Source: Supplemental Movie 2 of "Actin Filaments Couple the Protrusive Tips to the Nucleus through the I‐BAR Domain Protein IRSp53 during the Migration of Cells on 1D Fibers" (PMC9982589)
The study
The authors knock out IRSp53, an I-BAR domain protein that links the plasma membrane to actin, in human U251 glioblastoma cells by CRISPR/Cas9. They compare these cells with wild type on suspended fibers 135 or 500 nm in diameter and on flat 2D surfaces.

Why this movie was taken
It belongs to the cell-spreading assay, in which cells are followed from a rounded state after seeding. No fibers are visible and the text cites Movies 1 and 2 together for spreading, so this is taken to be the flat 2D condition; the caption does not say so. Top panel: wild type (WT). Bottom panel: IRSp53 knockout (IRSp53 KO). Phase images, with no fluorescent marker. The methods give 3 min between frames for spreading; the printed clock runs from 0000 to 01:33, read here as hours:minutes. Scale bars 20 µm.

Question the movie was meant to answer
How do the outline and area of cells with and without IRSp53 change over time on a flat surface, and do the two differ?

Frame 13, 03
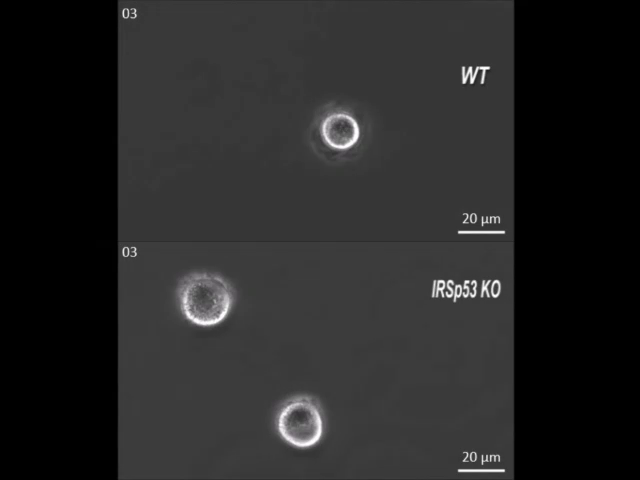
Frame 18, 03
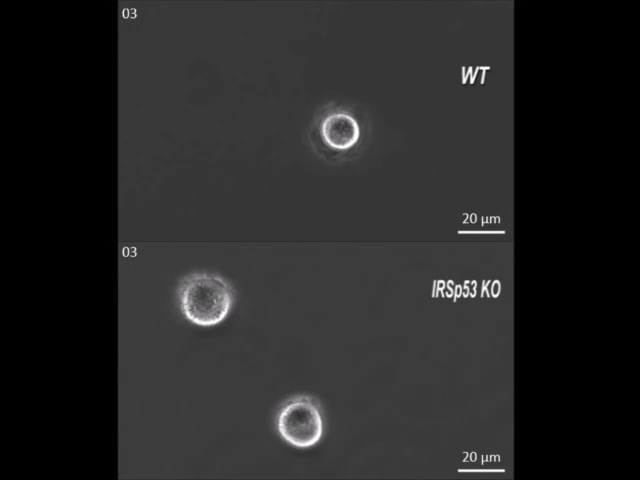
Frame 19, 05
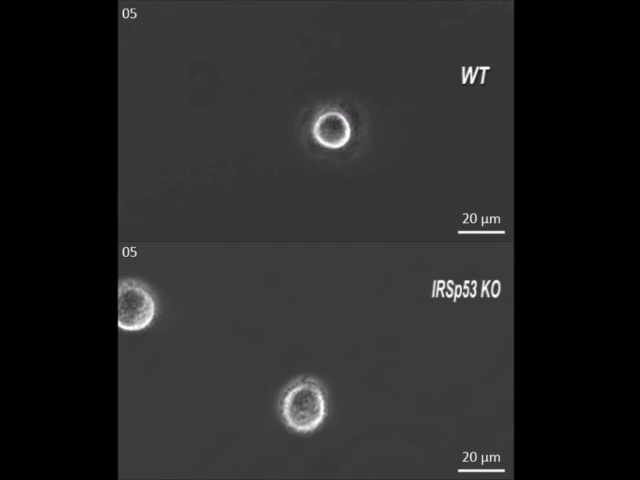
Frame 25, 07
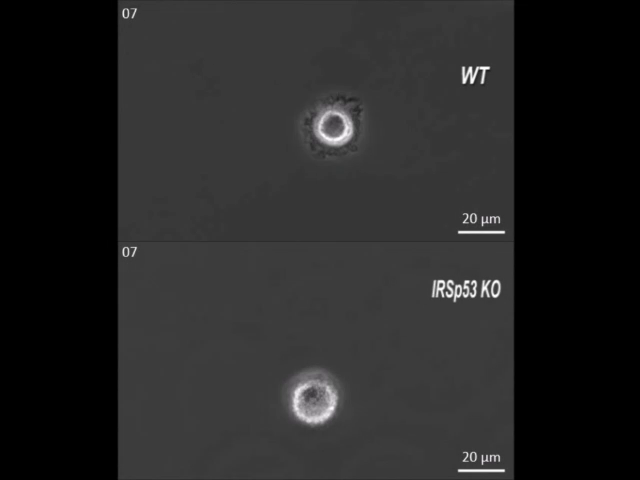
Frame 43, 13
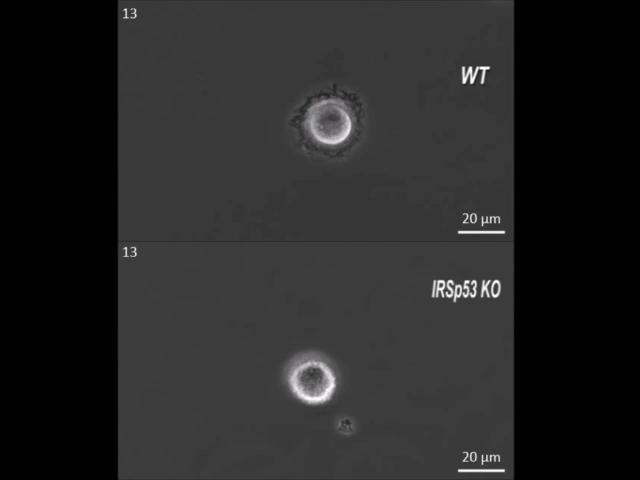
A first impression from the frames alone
Aligned on its own start, the knockout cell spreads faster at first and then stalls early. Seen: the wild-type skirt is about 26 µm wide at clock 03 and reaches 31-32 µm only by 11-13, about 8-10 min later. The knockout is round at 15, has a few folds at 17, and is already about 31-33 µm wide at 19, so its first burst takes about 2-4 min. It then slows to about 35 by 45 µm at 31 and barely grows until 43, while the wild type keeps growing past that size. This revises my summary's 'slower early spreading': the knockout looks late, quick, then arrested. Inference: IRSp53 may matter more for sustaining or consolidating edge advance than for the first actin push, or a longer rounded wait may store membrane and contacts that are released as a burst. Caveats: one cell per genotype, a lopsided knockout skirt, and a pale early wild-type margin that could hide its true onset.

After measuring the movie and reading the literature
Late knockout cell expands fast, pauses, grows again
In this single pair of cells, the one lacking IRSp53 starts to flatten about 16 minutes later, covers more ground in its first 10 minutes than the normal cell did in its own, then pauses and slowly grows again; the paper's 20-cell averages show only a short delay, with similar slopes and end areas.

The test this claim needs, many cells aligned on true contact, cannot be run here: the movie holds one wild-type and one IRSp53 knockout glioblastoma cell. The nearest test, the paper's 20-cell plot, speaks against a genotype effect.

The first reader proposed that, aligned on its own first skirt, the knockout is late, quick and then arrested.

Late is right for this cell. It stays round and shifts about 28 µm before frame 49; folds appear at frame 55, about 18 min. A second knockout cell drifts away unspread. I infer weak attachment, so the wait may reflect landing rather than IRSp53. The wild-type cell has a pale margin by frames 7-13.

Quick is right for this pair, in area. Hand-traced, the knockout goes from about 600 to 1200 µm² in 8 min; wild type goes from 585 to 760 over its first 8-10 traced minutes. Halo-inclusive masks agree. Two qualifications matter. Wild type is out of focus in frames 7-19: its pale rim is 33-35 µm wide, then gives way to a crisp 26 µm edge at frame 25, so the reader's widths mix two kinds of edge. And wild type has its own fast phase between about 16 and 28 min, at the same clock time as the knockout's, with overlapping slopes. It mainly spent longer in a slow ruffled stage first.

Stalled is half right. Hand traces show a pause: 1336, 1168 and 1257 µm² at 32, 38 and 44 min. One mask agrees; two automated series do not, one of them with a known error there. The pause is not lasting: the cell reaches 1649 by 92 min. Its traced late rate (7.5 µm²/min) is below the wild-type mask slopes (12-13), whereas matched masks give nearly equal rates, so late equality is unsettled. It ends smaller than this wild-type cell.

Supplementary Figure S3 plots flat 2D area for 20 cells of each type: the knockout mean lags by several minutes, rises with a similar slope and ends at nearly the same area, steady area not significantly different. The heading says depletion alters spreading on fibers but not on flat 2D. Unaligned means could still hide a sharper start. Reconstitution was not tested for spreading. In Movie 1, on a fiber, the one knockout cell shows no early burst.

Contact, fast spreading and slow spreading, asynchronous between cells, is standard and has been measured with onset alignment. I judge this pair to be ordinary variation in that sequence, sharpened by focus. A role of IRSp53 in sustaining advance, or of stored membrane, is untested.

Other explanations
1. Focus/visibility (contributes; about 35% as a material part, not as sole cause): wild-type pale rim becomes a crisp smaller edge between frames 19 and 25. Against: halo-inclusive area still gives KO a gain of about 700 µm² in 10 min against about 190.
2. IRSp53 needed to sustain advance rather than for the first push (about 7%, raised after the traced pause). For: pause at t32-44 and smaller end area in this cell. Against: growth resumes; S3 end areas equal with n = 20. Fig. 8: slower actin flow in knockout with GFP than with GFP-IRSp53 on 2D glass, but in spread cells, so it does not separate start from maintenance.
3. Stored membrane or contacts released as a burst after a long rounded wait (about 8%). For: about +340 µm² in one 2-min step. Against: no measure of membrane or contact; the cell was moving, so firm contacts are unlikely; no short- versus long-wait cells.
4. Cell size: round bodies 23.0 and 24.0 µm, too close to explain it.
5. Clock mismatch between panels: clocks agree within about 1 min; rejected.

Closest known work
Nearest: PMC6310885 (opened, passages): fibroblasts and cancer cells virtually synchronized at spreading onset; fast first minutes then slow, asynchronous between cells. Same time course and alignment idea; no IRSp53. Left as new: only whether IRSp53 loss changes the onset-aligned curve, which one cell cannot show.
PMC9982589 (source, opened): same cells and assay; n = 20 area curves, a lag with similar slope and end area; not aligned.
PMC2581916 (opened, passages): P0/P1/P2 phases of fibroblast spreading; no IRSp53.
PMC8185649 (opened, passages): IRSp53-null HL60 cells keep WAVE complex at lamellipodia; not a spreading assay.
PMC5220365 (opened, passages): IRSp53/IRTKS redundancy in embryos; no spreading kinetics in passages read.

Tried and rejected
Local-deviation masks include the phase halo and JPEG blocks; one wild-type mask jumped to background at frame 31. High-pass masks overrun pale edges and took in debris beside the knockout at frames 37-49. The polar DP edge locked inside the skirt in pale frames of both cells; lambda 0.2 failed in many frames. Halo mask loses the thin wild-type edge late (slope -0.2 against KO 8.8, t32-92) and is not used there. Early frames and late knockout frames were therefore hand-traced (one tracer, not blinded); two traces of the same knockout frame 97 gave 1366 and 1336 µm². My first reading, that the knockout did not pause, is withdrawn after a check. First Movie 1 kymograph failed for the knockout (crop ran into the black border) and was redone. S3 single-cell traces overlap too much to digitize.

